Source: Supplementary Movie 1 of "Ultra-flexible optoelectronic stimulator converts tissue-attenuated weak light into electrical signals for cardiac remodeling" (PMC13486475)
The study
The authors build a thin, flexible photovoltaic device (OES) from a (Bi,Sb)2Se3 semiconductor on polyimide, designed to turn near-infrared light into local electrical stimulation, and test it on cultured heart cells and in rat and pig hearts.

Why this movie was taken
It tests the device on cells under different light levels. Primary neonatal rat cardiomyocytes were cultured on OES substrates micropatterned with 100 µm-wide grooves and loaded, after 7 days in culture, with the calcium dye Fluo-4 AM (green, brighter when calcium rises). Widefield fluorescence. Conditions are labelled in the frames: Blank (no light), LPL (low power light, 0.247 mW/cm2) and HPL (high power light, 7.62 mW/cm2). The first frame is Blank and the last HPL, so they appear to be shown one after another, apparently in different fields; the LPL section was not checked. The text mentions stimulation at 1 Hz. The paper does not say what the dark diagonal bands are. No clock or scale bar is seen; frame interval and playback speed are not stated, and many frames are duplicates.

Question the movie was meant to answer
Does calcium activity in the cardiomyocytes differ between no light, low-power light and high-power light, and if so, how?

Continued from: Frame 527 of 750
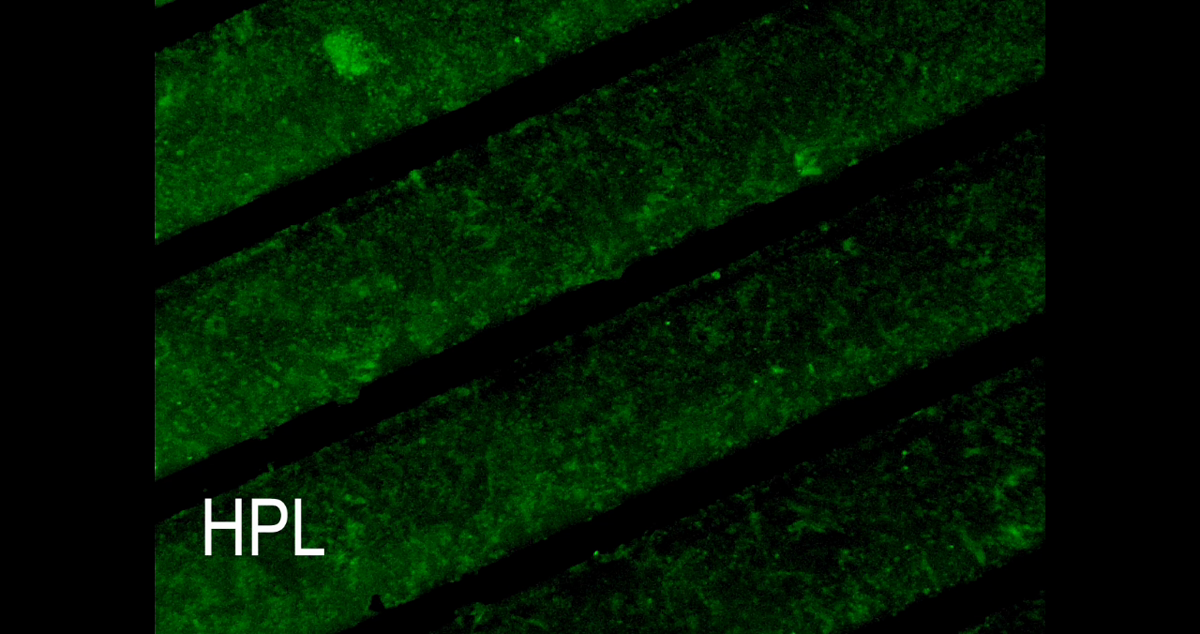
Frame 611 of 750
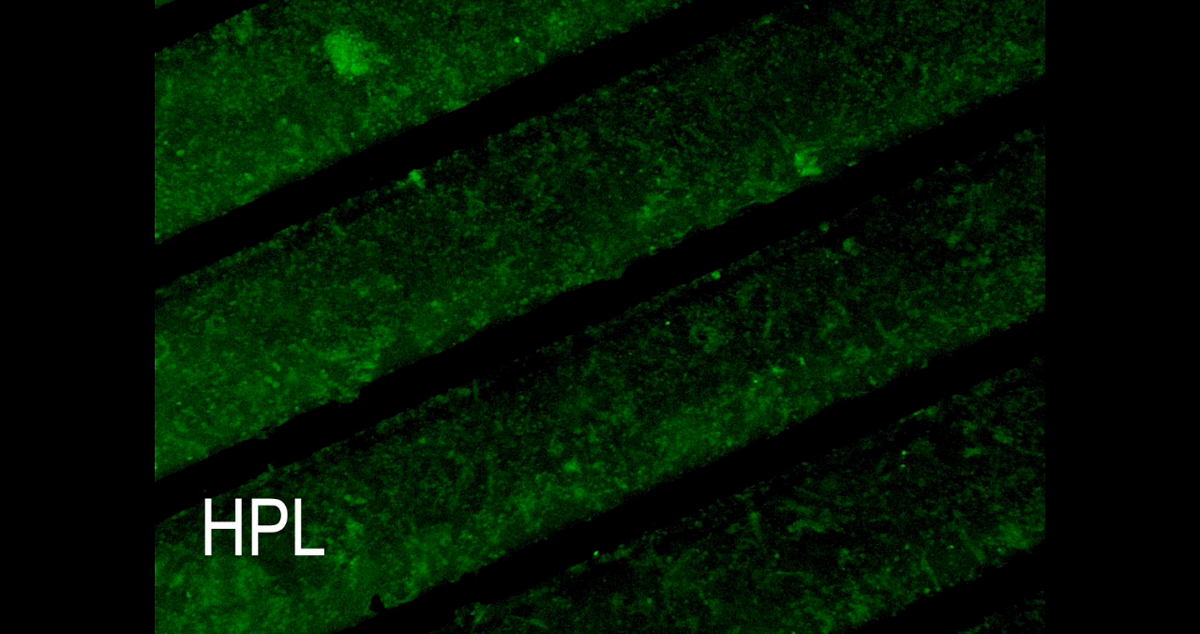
Under high-power light the layer is firing recurrent calcium transients, some shared across strips but not all in step. In the lower-middle strip, elongated cells that were barely visible fire three times in quick succession, near frames 539, 551 and 563, and fall between each. They then stay weak until a broader event near 593, which also recruits cells in the two strips above; by 611 they show only a weak rise. A patch farther right in that strip joins only some of these beats. Cells along the band in the upper strip fire on their own at 545 and with the broad event later. Spacing of 12 to 15 file frames in successive beats is close to that under low light, which fits a similar drive or a similar spontaneous rate.

The compact cell at the edge of the upper-middle strip differs: it is bright before the broad event, low during it and bright again now. It may have its own pacemaker, or sit at a different phase of a travelling wave. Cells at the far right of the lowest strip fire at the start and twice more, near 563 and 599, less often than the elongated cells, as would happen if they answered only some beats. The compact bright cell in the upper strip stays nearly constant, supporting thickness or dye load. These cells are less synchronous than the low-light network.

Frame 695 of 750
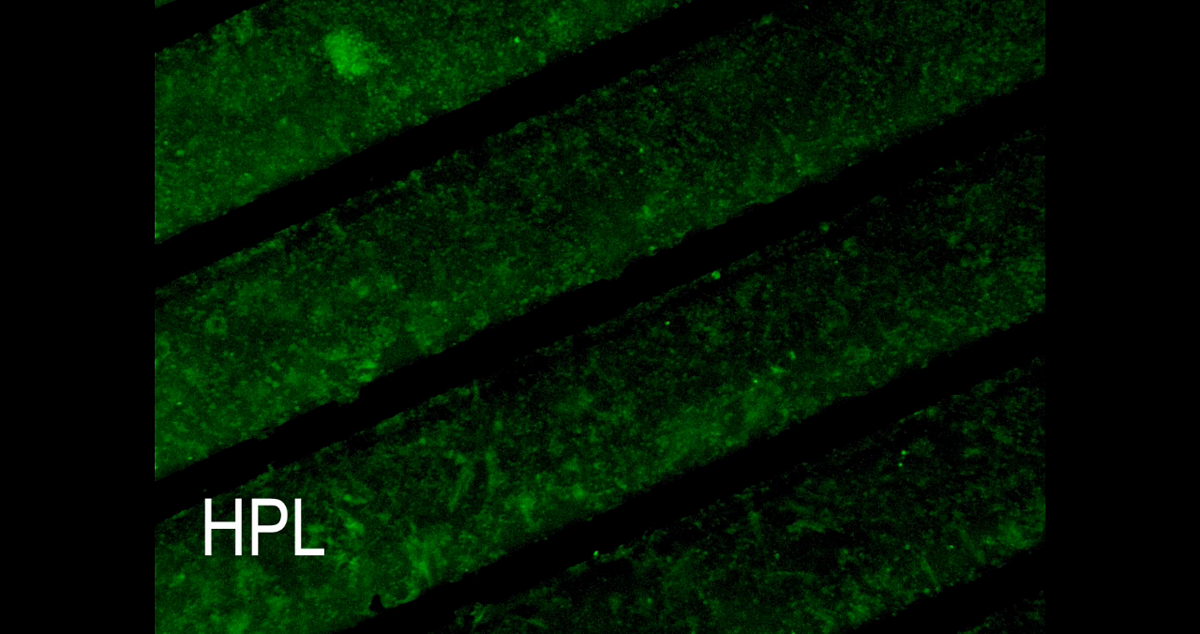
Under high-power light, calcium transients recur across several strips, but neighbouring groups keep different timing, so the layer is not beating as one sheet. The elongated cells at the left of the lower-middle strip fire near 623, 635, 653 and 683, more weakly near 668, and are high again now, clearing almost completely between beats. The patch farther right in that strip fires with them at 623 and 653, stays silent at 635, and fires strongly at 665 when they are weak. In the upper strip, a group along the band fires in most of the same beats, while a small compact cell across the band peaks later, after the group has faded. Between these events nearly all cells are low together.

Beats such as the one at 653 light up most active cells in several strips at once, so the groups seem to share one rhythm with offsets, not unrelated rhythms. That could come from a common light drive with uneven capture, from delayed spread through the layer, or from pacemakers of similar rate. Cells that miss stimuli because they are still refractory would also drop beats as the patch does, and the far-right cells of the lowest strip again fire in only some beats. The staggered timing weakens my suggestion that greater density would favour synchrony, and coupling may be incomplete.

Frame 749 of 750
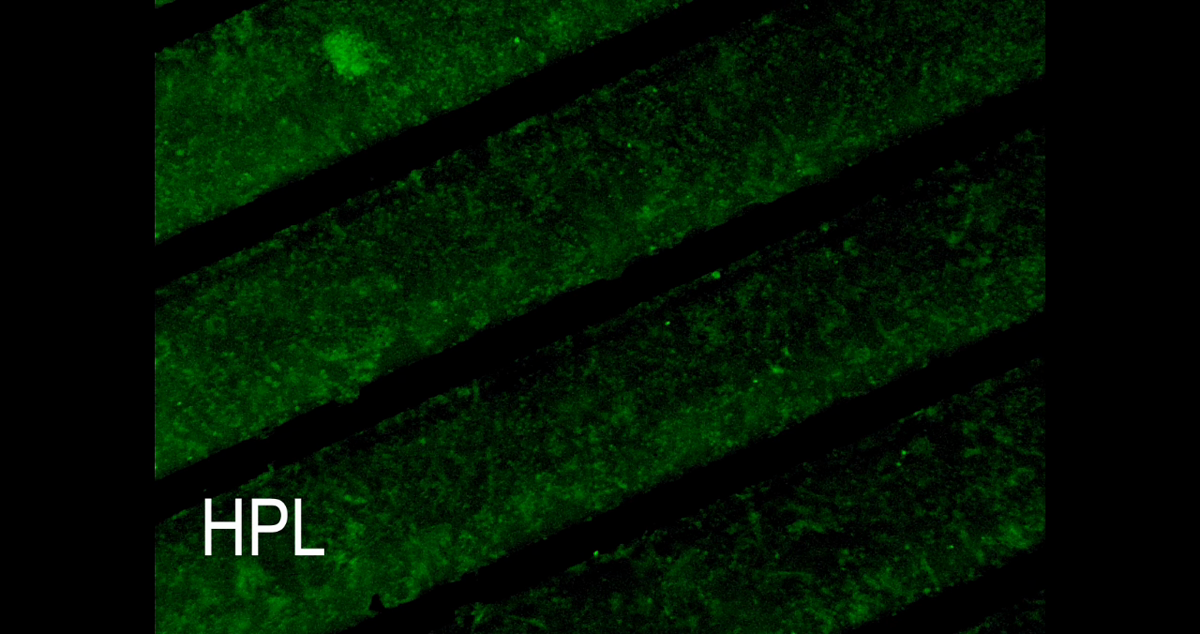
Under high-power light, the layer goes through another round of staggered calcium transients and ends with most cells low. The elongated cells in the lower-middle strip clear first, fire weakly near 707 and 725, and rise strongly once more near 737. The compact cell in the upper-middle strip fires as they fade, is low when the upper-strip group peaks near 713, and then fires again near 731 and 743. Far-right cells in the lowest strip fire near 719 and 743, again at about half the pace of the others. In the last image a few cells in the upper-middle strip are starting another beat.

The compact cell's timing against the upper-strip group repeats what I noted earlier. Cells toward the right also tend to peak later than those on the left, by less than one image. That hints at delays from a travelling wave or uneven light drive, not wholly independent pacemakers, though the delays are only loosely repeatable.

Overall, most active cells in HPL share a rhythm of about 15 file frames, nearly the same as LPL, while Blank shows no such rhythm. HPL is less synchronous than LPL. The matching pace in two separate fields fits an outside pacemaker, and is 1 Hz if the file runs at 30 frames per second. Because field and cell density also differ and no light pulses are marked, light cannot be isolated as the cause.

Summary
Cardiomyocytes raise cytosolic calcium when depolarisation opens L-type channels and triggers sarcoplasmic reticulum release, then clear it mainly through SERCA and the sodium-calcium exchanger. The device's photocurrent is meant to start this cycle. Times are frame numbers; the title card gives 2× playback, but the file's frame rate is not stated, and a new image appears only every six frames.

In Blank (77–301), sparse cells fired spontaneously in small groups with long rests. Twice a large group in the upper second strip fired (137, 221) and the third-band cells followed one image later (143, 227). The next step varied: the fourth-band group at 149, the trio at 233. A third sequence near 287–301 used only some of these cells.

In LPL (305–523), a denser network fired 15 times, on average every 15 frames, nearly in unison across strips, with one pause before 473. The middle strip slightly led the upper strip.

In HPL (527–749), an apparently near-continuous layer fired at almost the same pace (about 14.8 frames), but groups were offset and some dropped beats. Broad events at 593 and 653 crossed several strips. Most cells were low at 749.

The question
Calcium activity does differ between sections. Blank cells have no common rhythm. In LPL essentially all active area follows one rhythm, and in HPL about nine tenths does. Synchrony is highest in LPL (mean correlation between active points about 0.8), lower in HPL (0.3) and lowest in Blank (0.2), so more light did not bring more synchrony. The shared pace in two separate fields fits outside pacing; it is 1.0 Hz if the file runs at 30 frames per second and 0.83 Hz at 25. With only about two and a half images per beat, aliasing cannot be excluded.

The movie cannot show that light caused the rhythm. Each condition is a different field, cell density seems to rise from Blank to HPL, no light pulses are marked, and no LPL or HPL field is shown in the dark. Density matters: unstimulated confluent neonatal rat myocytes coordinate their calcium oscillations while single cells do not (PMC3338611), and in the paper's electrode experiment (Supplementary Movie 2) the 0 V/cm culture also beats regularly and in unison. Overall brightness cannot be compared between fields.

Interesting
First, the unlit cells twice fired in the same order across the strips, one step per image. If this is spread, it is probably below 1 mm/s, against about 150 mm/s in paced neonatal rat monolayers (PMC10920281). Long delays at weak contacts, a chemical signal or chance timing could explain it. Confidence is high for the order, low for the cause. Faster imaging, a gap-junction blocker and a purinergic blocker would test it.

Second, HPL cells shared a pace but not a phase: the compact cell in the upper-middle strip peaked late, and far-right cells of the lowest strip fired about every second beat. A travelling wave, uneven capture of light pulses or refractoriness could do this. Confidence is moderate for the pattern, low for the cause. Activation maps with recorded light pulses, in one field with light off and on, would separate these.

Third, the very bright round LPL cell changed by only about 3% while thin processes of its neighbours rose by 40 to 60%, and that small ripple is probably their light. It may be calcium-overloaded, dying or dye-rich. Confidence is high that it stayed bright, low on why. A ratiometric dye, shorter exposure and a viability stain would help.

